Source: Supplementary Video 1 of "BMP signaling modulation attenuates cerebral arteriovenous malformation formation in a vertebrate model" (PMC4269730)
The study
The author models cerebral arteriovenous malformations (direct artery-to-vein connections without a capillary bed) in zebrafish by injecting one-cell embryos with a morpholino against alk1, a TGF-beta family type I receptor, and tests what the drug losartan, added at 24 h after fertilization, does in this model.

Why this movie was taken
Blood flow in the body and tail was judged by eye, using light microscopy, in uninjected, morphant-control and losartan-treated morphant embryos. This movie is cited for the uninjected group, so the embryo had no morpholino. It is a single transmitted-light view of the body and tail, with the yolk at the left and the tail tip at the right. No fluorescence is shown, although the line used for the study carries green endothelial cells, Tg(flk1:EGFP). The embryo's age in this movie is not stated (other measurements in the study were made at 4 days). Frame interval and scale are not given; about half of the file's frames are duplicates.

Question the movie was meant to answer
Is there blood flow in the body and tail of an uninjected embryo, and what does it look like?

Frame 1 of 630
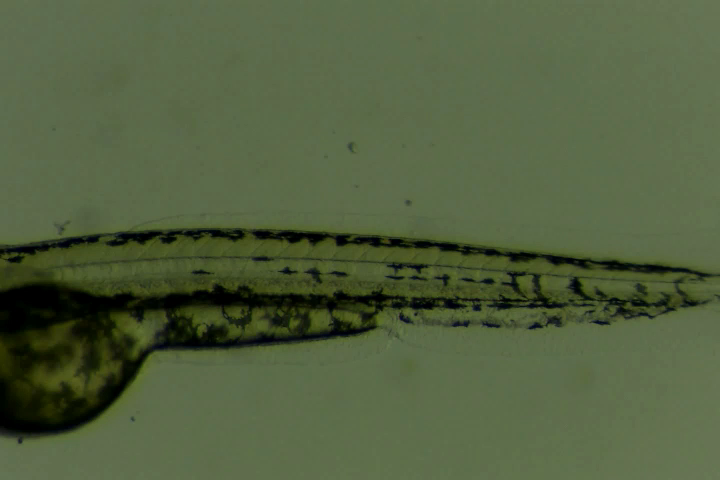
The trunk and tail of this uninjected zebrafish embryo carry a simple circuit. The heart, outside this view, drives red cells tailward in the dorsal aorta, just beneath the notochord. Some blood detours through intersegmental vessels between the somites, and the rest turns near the tail tip into the caudal vein and returns through the posterior cardinal vein. In other work, embryos lacking alk1, which acts in arterial endothelium and restrains vessel calibre under flow, develop arteriovenous shunts in the head that can divert blood from the trunk and tail. Flow here is therefore a readout of whether the circuit is intact, and this embryo sets the normal reference.

The body looks healthy: the trunk is nearly straight, the somite boundaries are regular, the notochord is continuous, and I see no obvious swelling or pooled blood. Melanophores already form dorsal, lateral and ventral stripes, while the yolk ball and its extension are still large, so the embryo is probably two to three days old. A granular band below the notochord lies where the axial vessels should run and may include red cells, but muscle and other tissue overlap it, and melanophores hide part of this region. One still cannot show flow; that requires cells changing position between frames.

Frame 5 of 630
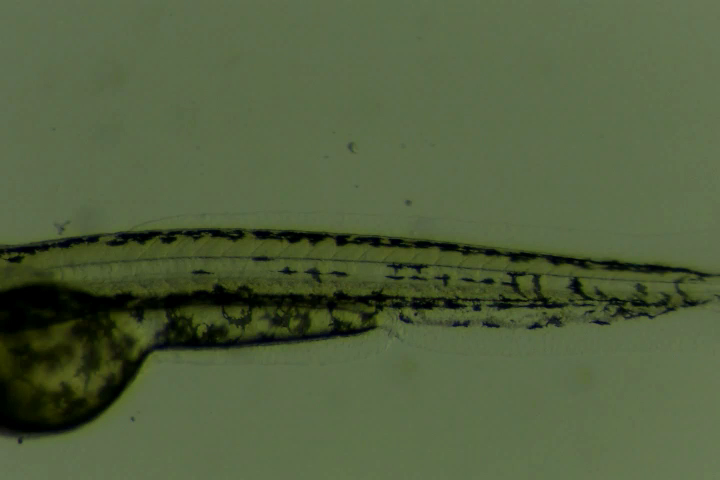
Blood is already moving through this embryo's axial vessels, in opposite directions in artery and vein. In the dorsal aorta beneath the notochord, the grain of packed red cells keeps its pattern and shifts slightly tailward, by less than a sixth of a somite per new picture. In the posterior cardinal vein just below it, and less clearly in the caudal vein, the grain shifts headward by a similar amount. The coarse, nearly stalled aortic grain suggests the slow end of a heartbeat, when the ventricle is relaxing, although one short stretch cannot show a rhythm.

The somites, notochord, fin fold and melanophores hold their places, so the trunk muscle is quiet and body movement cannot explain two neighbouring bands moving opposite ways. The aortic band also changes several times more between pictures than the notochord does, so this is not general flicker. The embryo is probably anaesthetised, although the background does not say so. I follow the pattern of the crowd here, not single red cells.

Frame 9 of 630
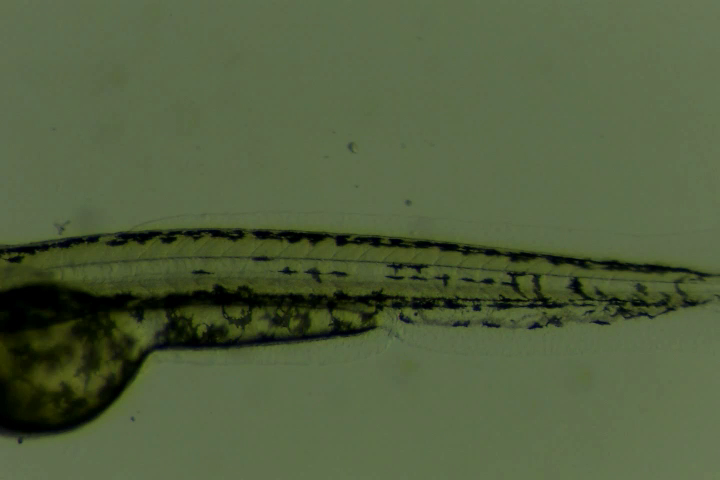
The ventricle has probably just ejected, and the aorta carries the surge. Beneath the notochord, the coarse grain of red cells falls to about half its earlier contrast by frame 7 and is still a smooth, greyer band at frame 9. Red cells moving far enough during each exposure would smear into a streak in this way. Notochord and somite edges just above stay sharp, so neither a twitch nor a change of focus did this. In other zebrafish embryos aortic blood cells accelerate sharply with each ventricular contraction and then slow (PMC1955438).

During the surge itself the smeared aortic pattern can no longer be matched reliably from picture to picture, so its peak speed is open. The veins are different: as the surge begins, grain in the caudal and posterior cardinal veins can still be matched and continues headward at nearly its earlier pace. Venous return is therefore running while the artery is in its fast phase, as expected if the capillary and plexus vessels between them soften the pulse.

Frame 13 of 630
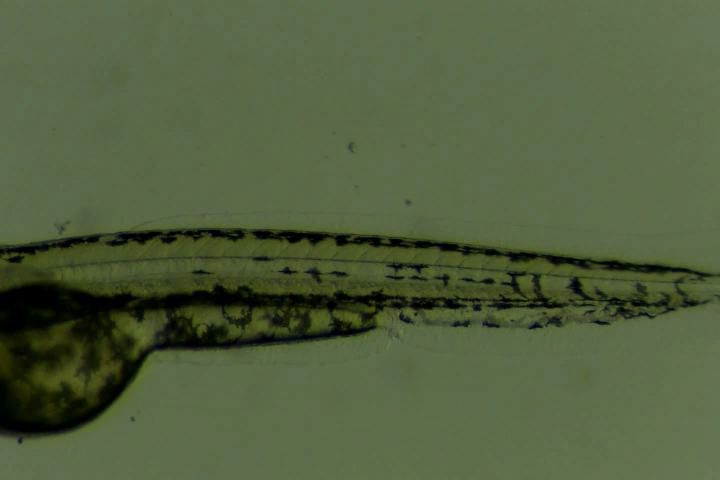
The surge is passing and blood in the dorsal aorta is slowing down. Red cells separate out of the smooth band into coarse grain again, and the grain now moves tailward by a distance that can be measured: just over a third of a somite per new picture at first, then about a fifth. Return of grain together with falling speed is what a heartbeat predicts, because cells that travel less during each exposure smear less. A compression refresh also touches this interval, and the notochord texture flickers with it, but a refresh would not make the aortic pattern travel.

The caudal and posterior cardinal veins carry their grain headward over the same pictures, by about a quarter of a somite per step. So artery and vein run in opposite directions within the same stretch of trunk, which is the basic sign of an intact loop. The somite boundaries and neighbouring melanophores stay in place. I still follow groups of cells rather than any single red cell.

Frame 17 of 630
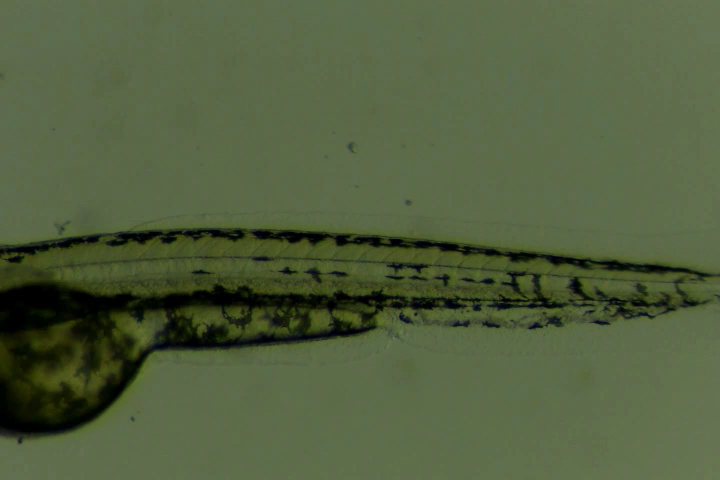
Blood in the dorsal aorta is near the end of its slow phase, ready for the next beat. The grain beneath the notochord stays coarse and drifts tailward by only about a sixth of a somite per new picture, compared with over a third just after the surge. The aorta has therefore passed from near-stalled grain, through a smooth fast phase, back to slow coarse grain in about sixteen frames, which is probably one heartbeat. One cycle does not yet prove a rhythm.

The aortic grain keeps rearranging several times more than the notochord or the medium does, so a compression refresh cannot account for it. The caudal vein again carries its grain headward at about the pace the aorta has now slowed to; the posterior cardinal vein is too poorly resolved in these few pictures to add to this. The trunk muscle stays quiet. With slow, crowded blood moving tailward above and headward below, there is no sign here of a stalled or reversed circulation.

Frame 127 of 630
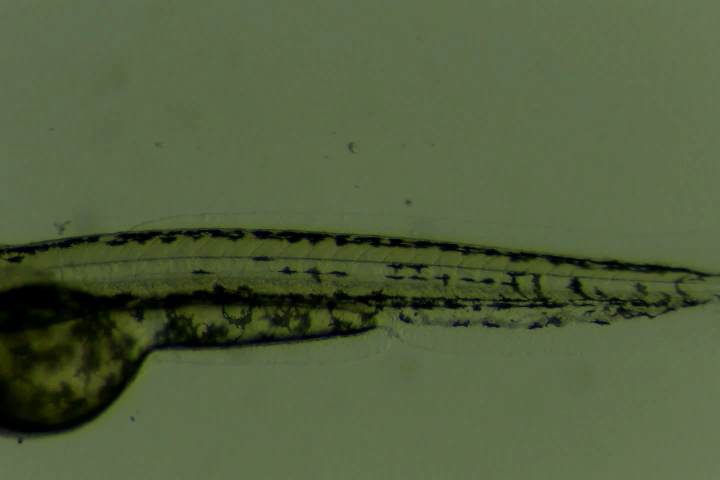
The heart drives a regular pulse through the trunk: since the last note the aortic band has smoothed and become grainy again seven times, about once every sixteen frames. The notochord, muscle and yolk extension do not share this rhythm, so it belongs to the blood. In each beat the red cells race tailward, blur, then slow to a crawl with sharp grain before the next surge; the last surge peaked near frame 119 and the grain has now returned. The frame interval is unknown, so this cannot be turned into beats per minute.

The fine vessels between the somites are also perfused. Sparse dark flecks, probably single red cells or small groups, run along several of them, toward the back in some and toward the axial vein in others. Vessels carrying blood away from the aorta are acting as intersegmental arteries, and those draining down as intersegmental veins; in other embryos the trunk settles on a roughly equal mix (PMC6737902). The caudal and posterior cardinal veins continue to run headward, and no blood pools.

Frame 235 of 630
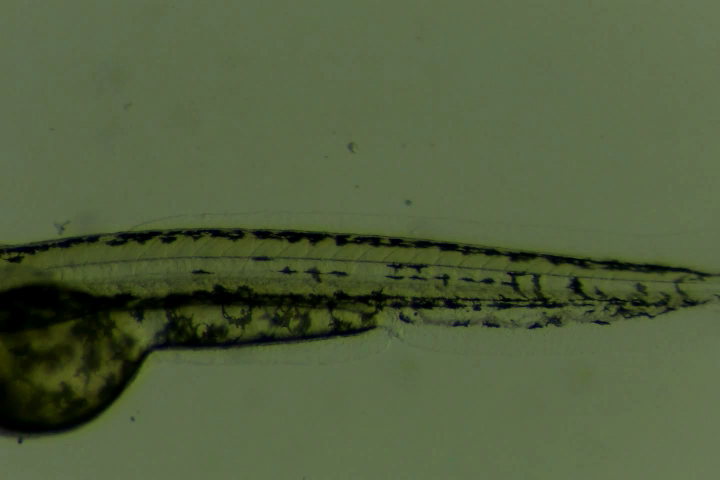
The heart keeps the same rhythm: seven more surges cross the aorta in this interval, still about sixteen frames apart, and the last one peaked near frame 229. The aortic grain has already sharpened again by frame 235 as the blood slows. Between surges the grain can be followed tailward with confidence, and the posterior cardinal vein carries its grain headward at about a fifth of a somite per new picture.

The pulse weakens along the aorta. In the front trunk the grain swings strongly with every beat, but near the tail the same swing is only about a quarter as large relative to its mean. Elastic aortic walls and the many side branches that drain blood into the intersegmental vessels would both smooth the flow in this way, although I cannot separate them here, and the narrower tail aorta is also harder to resolve. A steadier stream toward the tail would spare the delicate venous plexus from full arterial surges. No swelling, pooled blood or change in body curvature appears.

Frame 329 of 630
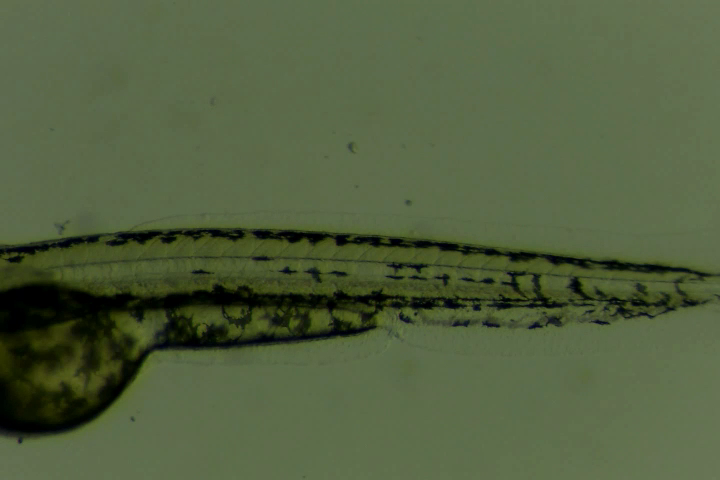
Blood returning from the tail runs through vessels of very different speeds. The main channel of the caudal vein carries a dense stream of red cells headward at about a fifth of a somite per new picture. Between it and the aorta lie narrower side channels, joined into loops, in which cells creep headward several times more slowly. This is the expected layout of a caudal vein plexus still being simplified: in other embryos competing branches diverge in flow, and the slower one narrows and is pruned as a single caudal vein forms (PMC8318303). Whether these slow channels are about to be lost is a guess, since none closes here.

Upstream, the aorta shows six more surges at the same rhythm, with tailward grain between them, and flecks still pass both up and down the intersegmental vessels. The muscle is quiet and the embryo probably anaesthetised. A speck drifting above the back is in the medium, outside the circulation.

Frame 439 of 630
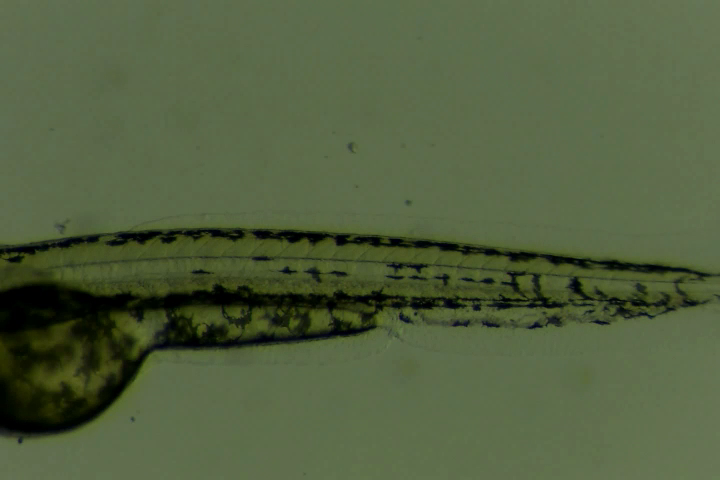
The circulation is in a steady state. Seven more surges pass down the aorta at the same spacing, and the posterior cardinal vein carries blood headward at the same pace as before, with no pause or slowing. The vein feels little of the heartbeat: its grain varies by only a few percent with the beat, while the front aorta swings by about a third. Small vessels between artery and vein usually absorb the pulse, so a vein this steady suggests that blood in the trunk and tail is not being short-circuited straight from artery to vein, although a small shunt could escape notice.

Moving red cells are a better test than healthy tissue. Zebrafish embryos can survive several days without circulation (PMC7554775), so intact somites, notochord and fin fold would not alone prove that blood flows. Here the tissue is unchanged and the blood visibly streams, tailward above and headward below, with no swelling or dark pool of blood.

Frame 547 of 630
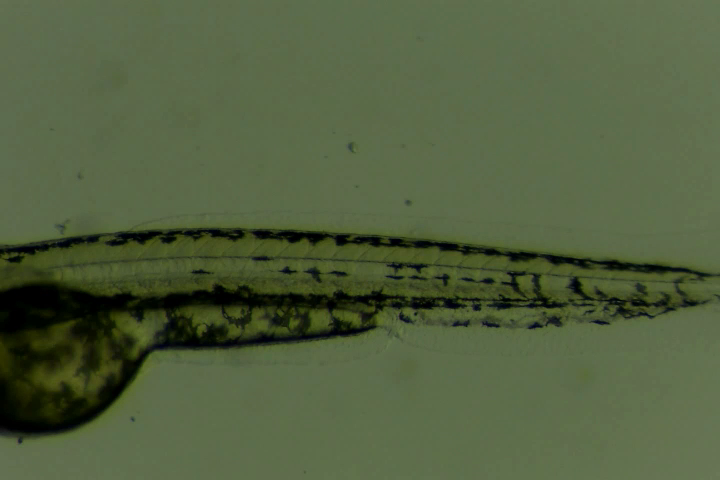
The heart and its circuit run on unchanged: seven more surges travel tailward in the aorta, and the veins keep draining headward. The last surge peaked near frame 541, when the aortic band was smooth, and its grain is coarse again now that the blood has slowed. Notochord striping just above stays sharp throughout.

The intersegmental vessels hold their assigned roles. The ones that carried flecks toward the back still do, and those that drained toward the axial vein still drain, so none has visibly reversed across many beats. Of the ten I can judge, six drain downward and four rise, close to the equal mix reported in other work, but too few to say more. This constancy suggests that artery and vein connections are settled, at least for the span of this recording; in other embryos these vessels all start as arteries and some are later taken over by sprouts from the vein (PMC6737902). A speck drifting up from the back lies in the medium and is not a blood cell.

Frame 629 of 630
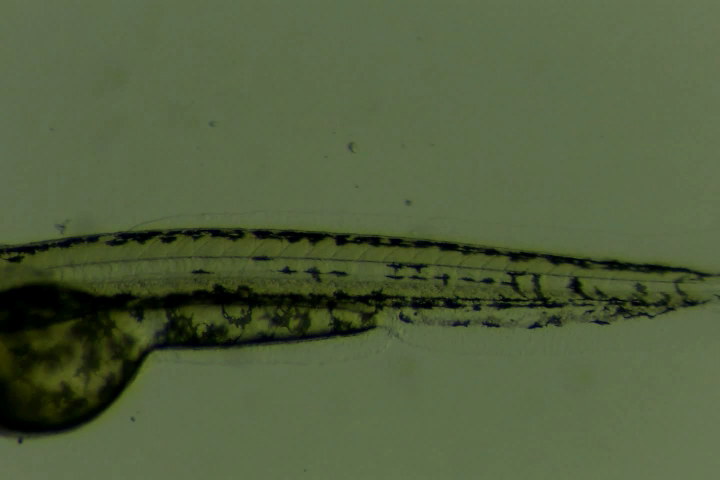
The embryo ends the recording with its circulation intact and still beating regularly. Five more surges have crossed the aorta since the last note, the final one peaking near frame 619, and the band is grainy now because blood is slowing before the next beat. A window that starts just before a surge looks coarse first, and one that ends after it looks coarse last, so the order depends only on where the beat is caught.

Over the whole movie about forty surges pass, spaced almost evenly at nearly sixteen frames. Between surges the aorta slows nearly to a stop in the front trunk but shows no sustained backward flow. Blood travels tailward to a hairpin near the tail tip and returns headward through the caudal and posterior cardinal veins, with intersegmental vessels carrying some up and some down. The muscle stays quiet, and no swelling or blood pool has formed. This is a full normal reference for trunk and tail flow, except that absolute speed and heart rate need the missing scale and frame interval.

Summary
This uninjected embryo has a complete, pulsing circulation through trunk and tail. From frame 1 to frame 629, red cells stream tailward in the dorsal aorta beneath the notochord, turn in a hairpin near the tail tip, and return headward through the caudal vein, its plexus and the posterior cardinal vein. Some blood also rises or drains through the intersegmental vessels. About forty surges cross the aorta, evenly spaced at nearly sixteen frames: the red cells blur as they race, then slow almost to a stop in the front trunk and show as coarse grain.

The pulse fades along the circuit. Aortic grain swings with the beat by over a third in the front trunk, about half that or less near the tail, and only a few percent in the posterior cardinal vein, where blood moves steadily at about a fifth of a somite per new picture. The somites, notochord, fin fold and melanophores kept their places, muscle stayed quiet, and no swelling or pooled blood appeared.

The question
Yes. Blood flows in the body and tail throughout, pulsing and tailward in the artery, nearly steady and headward in the veins. The evidence is that red-cell grain in each vessel can be matched from picture to picture and moves consistently in one direction, while the notochord between pictures does not move. Neither body motion nor compression could drive two neighbouring bands in opposite directions, or give only the blood a regular rhythm. I followed groups of cells rather than single cells in the large vessels. Peak aortic speed is poorly resolved because of blur, and absolute speed and heart rate remain unknown without the scale and frame interval. This is one embryo, so it supplies the normal reference and says nothing itself about alk1 or losartan.

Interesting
1. Intersegmental vessels divide into two working groups: of ten I could judge, six drained toward the axial vein and four carried blood toward the back, and none visibly reversed. The faint flecks near the upper notochord edge on the tail line lie in one of the rising vessels. I am confident that both directions occur, less in the exact count. A gata1 red-cell reporter crossed to flk1:EGFP would settle each vessel's identity.

2. Side channels of the caudal plexus carry cells several times more slowly than the main caudal vein. In other embryos, branches whose flow falls behind are pruned as one vein forms (PMC8318303), so these may be next; that is a guess. Filming the same tail for a day would show which close.

3. Age is probably about two to three days. The yolk is large, pigment stripes are formed, and loops remain in the plexus, which in other work falls to about two loops by 54 h. The aorta shows no sustained backflow; in other work brief backflow appears around day two and is gone later (PMC1955438). Other measurements in the study were made at four days, so filming timed siblings daily would show whether this reference matches them.

